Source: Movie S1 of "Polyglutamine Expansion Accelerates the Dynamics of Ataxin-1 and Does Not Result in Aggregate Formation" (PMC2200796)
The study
The disease SCA1 is caused by a lengthened polyglutamine tract in the protein ataxin-1. The authors express GFP-tagged ataxin-1 with a normal (Q2) or expanded (Q85) tract in cultured cells and compare the nuclear accumulations they form with each other and with those of other polyglutamine proteins, using live fluorescence microscopy, photobleaching and a filter assay.

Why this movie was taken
It belongs to the part on how the nuclear accumulations behave over time. It shows the expanded form, Atx1[Q85]GFP, transfected into cells (Cos-7 in this part of the paper). There is one greyscale panel; bright signal is GFP-tagged ataxin-1, and the round bright objects are the nuclear accumulations. The caption gives 20 s between frames, but the methods give 2 s for this kind of 2-D recording, so the total duration is uncertain. No clock or scale bar is visible in the frames supplied.

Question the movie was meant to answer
How do individual nuclear accumulations of polyglutamine-expanded ataxin-1 behave over time, in position, shape, size and number, and what happens if they meet?

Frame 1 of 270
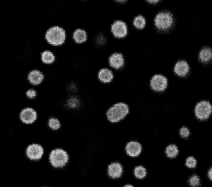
The field lies within what is probably a single transfected Cos-7 nucleus, where GFP-tagged ataxin-1 carrying 85 glutamines has gathered into roughly thirty separate bodies. From other work, ataxin-1 is a mainly nuclear protein that self-associates through its AXH domain, binds RNA and works with transcriptional repressors such as Capicua; even the normal-length form makes nuclear bodies when overexpressed. The long polyglutamine tract could add a tendency to lock into rigid, amyloid-like aggregates, so the movie asks whether these bodies are fixed solids or mobile, exchangeable assemblies. Solids that meet should stick and keep their shapes, whereas fluid bodies should merge and round up.

At this moment the protein is strongly partitioned: the bodies are bright and the nucleoplasm between them is nearly dark, though a dilute pool could fall below this display range. Most bodies are close to circular, as surface tension would produce, but a single frame cannot exclude even growth of a solid. Their sizes vary widely, and the faint ones probably lie above or below the focal plane. One central body is elongated, with a smooth outline and no internal boundary, so it may be two bodies caught partway through fusing. Just above it, two round bodies sit close together but remain separate.

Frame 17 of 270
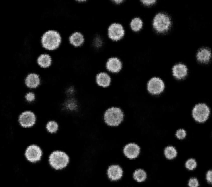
The elongated central body has relaxed into a near-circle, so this Q85 ataxin-1 body flows as a viscous liquid would, pulled round by surface tension. Its long axis shortens and its short axis widens, quickly at first and then more slowly, as expected when the driving curvature fades. Turning end-on is unlikely, because that would leave a circle only as wide as the old short axis, and this one is clearly wider. The result supports the earlier guess of a late-stage fusion, although the first contact was not recorded. Rounding took about 30 s or 5 min, depending on the frame interval. A rigid amyloid-like aggregate should have kept its shape.

The close pair above keeps its spacing and does not fuse, so proximity alone is not enough; chromatin may hold them apart. Most bodies shift together, those in the upper part further, which suggests the nucleus moving or turning slightly, or stage drift, more than independent travel.

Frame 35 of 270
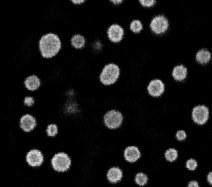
Two pairs of Q85 ataxin-1 bodies fuse, now with first contact recorded, so fusion is a real behaviour of these accumulations. In the upper left, a smaller body closes on its large neighbour, touches it around frame 23 and joins through a neck that widens within a few frames. The product is now egg-shaped, its blunt tip marking where the smaller partner entered. The central close pair follows: still separate at frame 26, a dumbbell by 29 and a shortening ellipse now. That corrects my earlier reading: whatever kept them apart, perhaps chromatin, was only a temporary barrier.

Each product is wider than either parent but not noticeably brighter, which argues for pooling of material rather than overlap in depth. Fast neck filling followed by slower rounding fits surface tension working against viscosity, and takes roughly 20 s or 3–4 min depending on the frame interval. The approaches probably reflect random, chromatin-constrained motion; other bodies mostly keep their spacing and shape.

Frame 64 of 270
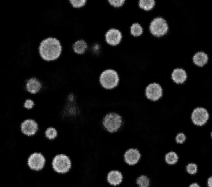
Both Q85 ataxin-1 fusion products finish rounding up, so their material still flows after joining and does not set in the merged shape. The upper-left body loses its blunt tip by about frame 45. The central ellipse is nearly round by about frame 49 and close to circular by 59, its long axis shortening as its short axis widens and the last asymmetry fading slowest. From first contact, each takes roughly 20–30 frames, about 40–60 s or 7–10 min. Two slightly oval bodies, one above the central product and one near the right edge, also become rounder, perhaps after fusions that were not recorded.

No bodies touch, split or newly form here, so encounters, rather than joining once in contact, probably limit fusion. Most bodies drift together, again suggesting movement of the nucleus or stage, though some spacings change slightly. Several bodies dim while keeping their width; with neighbours staying bright, movement out of focus is likelier than loss of protein.

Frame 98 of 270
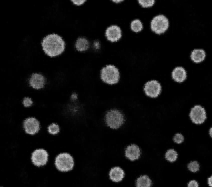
The Q85 ataxin-1 bodies stay separate over these 34 frames (about 68 s or 11 min), longer than a whole fusion took earlier. None touches, splits or newly forms, and the two fusion products keep their near-circular shapes. Meetings therefore still look like the limiting step. Small bodies show no clear shrinkage while large ones show no clear growth, so coarsening by transfer through the dilute pool is too slow to see here; fusion is the only visible route to larger bodies.

Most bodies share an upward drift, while those on the left move inward and several on the right move the opposite way. Rigid stage drift cannot produce this convergence, so the nucleus is probably deforming or turning slightly. One small body at the left edge moves away from its upper neighbour, evidence for some independent motion.

The right-edge body looks slightly oval again, which weakens my suggestion that its earlier rounding followed a fusion. Selective dimming with softening edges, as in the large body below the centre, still favours defocus.

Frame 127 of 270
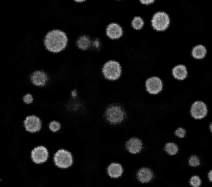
The Q85 ataxin-1 bodies again complete no fusion over these 29 frames (about 1 or 10 min), but one small, dim pair shows how an encounter can stall. The bodies beside the large upper-left fusion product draw closer, nearly touch around frame 117, then part slightly and still have separate centres. Their uneven, back-and-forth approach suggests confined random motion rather than steady pulling. Both are dim and probably out of focus, so they may lie at different depths without true contact.

The bodies near the right edge keep outlines only about a tenth longer than wide, varying no more than frame-to-frame scatter, so they say nothing new about how readily an isolated body recovers its shape.

Most bodies still drift upward, but those at lower right move about twice as far as many others. This differential motion supports nuclear deformation as well as any turning or stage drift. The large body below the centre stays blurred and dims further. Most sharp bodies keep their size while dimming by about a tenth, which bleaching or a slight focus shift would explain without loss of protein.

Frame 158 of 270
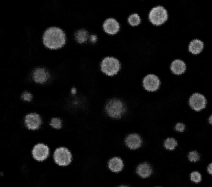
The Q85 ataxin-1 bodies complete no fusion over these 31 frames (about 1 or 10 min), and the dim pair beside the large upper-left body stalls a second time. Its members close until their outlines meet or overlap around frames 137–148, then part slightly, with no neck widening as in the earlier fusions. The smaller partner sharpens and brightens while the larger stays dim and diffuse, which strengthens the guess that they lie at different depths and overlap mainly in projection. A second faint pair, left of the centre, shows the same arrangement: a small, sharp body sits at the rim of a broad, blurred one without joining it. A barrier such as chromatin remains possible.

The two bright bodies at lower left edge slightly closer but keep a clear gap, while isolated bodies stay round and similar in size, so no ripening is visible.

Upward drift is again unequal: the right-edge body moves about three times as far as those at lower left, fitting nuclear turning or deformation. Several left-hand bodies now dim and blur, so this motion probably includes depth. The body appearing at the lower edge drifted in, so it is not new assembly.

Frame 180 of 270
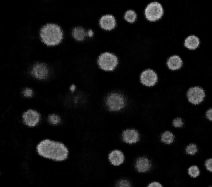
The two bright Q85 ataxin-1 bodies at lower left now fuse, the third fusion recorded from first contact and the clearest, because both partners are similar in size and in focus. They edge together slowly, with a narrow gap still visible at frame 169, then close it within four frames and form a dumbbell by 173. The waist then fills, leaving a smooth capsule that has yet to round up. The product is no brighter than its parents, so the material has pooled.

The waist needs about 8–10 frames to reach the width of the lobes, against about 3–4 in the similarly matched central pair near frame 27. These partners are only about a fifth wider, so size alone does not account for the delay. The material still flows roughly 145 frames (about 5 or 48 min) after that fusion, but it may have become more viscous, or its surroundings may resist more; one event cannot decide. The long wait since the earlier fusions supports encounters as the limiting step. Random motion probably brought the pair together, with surface tension taking over at contact.

The dim pair beside the large upper-left body still touches or overlaps without a widening neck, consistent with different depths. Elsewhere the bodies stay separate and continue their upward drift.

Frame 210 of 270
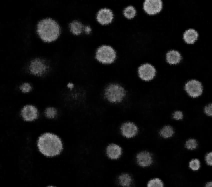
The newest Q85 ataxin-1 fusion product at lower left relaxes from a capsule to a nearly round body, so its material keeps flowing well after the waist has filled. Most of the shortening occurs by about frame 190; the remaining ellipse then rounds more slowly and is still slightly oval, as expected when surface tension loses its curvature gradient. The length shrinks while the width grows, and the final diameter is about what the capsule's volume predicts for a sphere, so the protein is rearranged with little visible loss.

Its elongation decays with a time constant of about 13–14 frames, against about 5–7 in the earlier fusions. For a simple liquid this time should grow in proportion to radius, yet this product is only 7–27% wider than the earlier two, so it rounds about twice as slowly as its size predicts. A rise in viscosity, a weaker surface tension or resistance from surrounding chromatin could do this. The body still behaves as a liquid, and a single late event does not establish ageing.

No other bodies fuse or split. The dim pair still does not merge, and bodies emerging at the lower edge arrive with the shared upward drift rather than by new assembly.

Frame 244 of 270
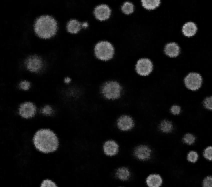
The Q85 ataxin-1 bodies complete no new fusion over these 34 frames (about 68 s or 11 min), again consistent with encounters limiting how fast they coarsen. The lower-left fusion product keeps its size but stops rounding: its length stays about a tenth greater than its width, with the long axis steady and still close to the line along which its parents met. An isolated liquid drop should finish relaxing, so a lasting constraint such as surrounding chromatin is plausible, as is partial stiffening inside the body. The ovality is small and falls far short of showing that the body has hardened.

In the dim upper-left pair, the small partner swings from slightly below its larger neighbour to slightly above it, at almost unchanged spacing. The larger one sharpens, yet no broad neck forms. An offset in depth remains likely, but a thin barrier or tether is possible.

Bodies on the right move upward about twice as far as those on the left, and two neighbours low in the middle separate slightly, so the nucleus is probably deforming as well as turning or drifting. Isolated bodies show no clear ripening.

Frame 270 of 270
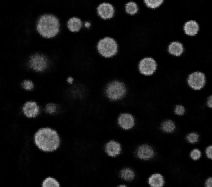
The Q85 ataxin-1 bodies end the recording without another fusion: none joins, splits or visibly ripens over these 26 frames (about 52 s or 9 min). In the upper-left pair, the small partner edges away until a dark gap separates it from its larger neighbour, and both are now fairly sharp. They had therefore not merged. An offset in depth or a thin barrier still fits, while my suggested tether now has less support.

The lower-left fusion product remains as oval as before nearly 100 frames after contact, its long axis unchanged, so a lasting constraint such as surrounding chromatin, or some stiffness within it, fits better than unfinished relaxation. Drift is now mainly sideways and unequal, and the blurred central body moves nearer the one below it, which suggests local motion within the nucleus.

Across the movie, three recorded fusions each pool material and round up, so the expanded tract has not made these bodies rigid solids. The last of them rounds about twice as slowly as its size predicts, a hint of thickening that one event cannot prove. Molecular exchange and any difference from Q2 remain untested here.

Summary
Ataxin-1 with 85 glutamines concentrates in separate, mostly round bodies in what is probably one Cos-7 nucleus, leaving the nucleoplasm almost dark. The bodies behave as viscous liquids: surface tension pulls them round, and they coalesce when they make real contact. An elongated central body rounds by frame 17. A small body joins its large upper-left neighbour from about frame 23, and a central pair fuses between frames 26 and 29; both products are nearly round by about frames 45–59. After a long wait, two similar-sized lower-left bodies fuse at about frames 169–173 and are nearly round by 210, flowing about twice as slowly as their size predicts. Between fusions the bodies mostly keep their size and shape while drifting together unequally, probably because the nucleus moves or deforms, perhaps with stage drift. Meetings, chiefly random and perhaps chromatin-constrained, therefore seem to limit coarsening. The recording lasts about 9 min at 2 s per frame or 90 min at 20 s.

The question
Individual Q85 bodies mostly stay round and constant in size. Within the shared drift, spacings between neighbours change slowly, at most by about one body diameter over the movie. When bodies touch they can fuse, form a neck, pool their material and round up, replacing two bodies with one larger body. Frames 23–59 and 169–210 show this clearly, with frames 1–17 supporting it; no body splits. Other work on the same construct in Neuro-2a cells also found liquid bodies that fuse and round up (PMC6994494). The movie clearly answers what can happen on meeting. It answers position and number only partly, because drift and focus carry bodies in and out of view. It cannot show molecular exchange or how Q2 compares, and it only hints at later stiffening.

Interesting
First, the dim pair beside the large upper-left body approaches repeatedly (frames 117–244) but is separate at 270. Different depths are likely, and a second faint pair left of the centre overlaps in the same way without joining; a chromatin or surface barrier is possible. Confidence is low. Fast 3-D imaging with labelled chromatin would decide.

Second, small bodies show no clear shrinkage beside large ones, so transfer through the dilute pool seems slow and fusion dominates growth. Confidence is moderate, since defocus and gradual dimming hamper sizing. Volume tracking over hours, with photobleaching to measure exchange, would test it.

Third, the lower-left product relaxes with a time constant of about 13–14 frames, against 5–7 for the earlier fusions, although it is only 7–27% wider than those products. It then stays about a tenth longer than wide, along nearly the old contact axis, from about frame 210 to the end. Size therefore does not explain the slowing; rising viscosity, perhaps from age or light exposure, or confinement by chromatin could. In other work, oxidative stress slowed exchange in these bodies, as in a gel (PMC6994494). Confidence in the slowing is moderate, since it rests on one late event, and in its cause low. Plotting relaxation time against size for many fusions of different ages, in Q2 and Q85, with the frame interval verified and light dose varied, would test hardening; altering chromatin compaction would test confinement.

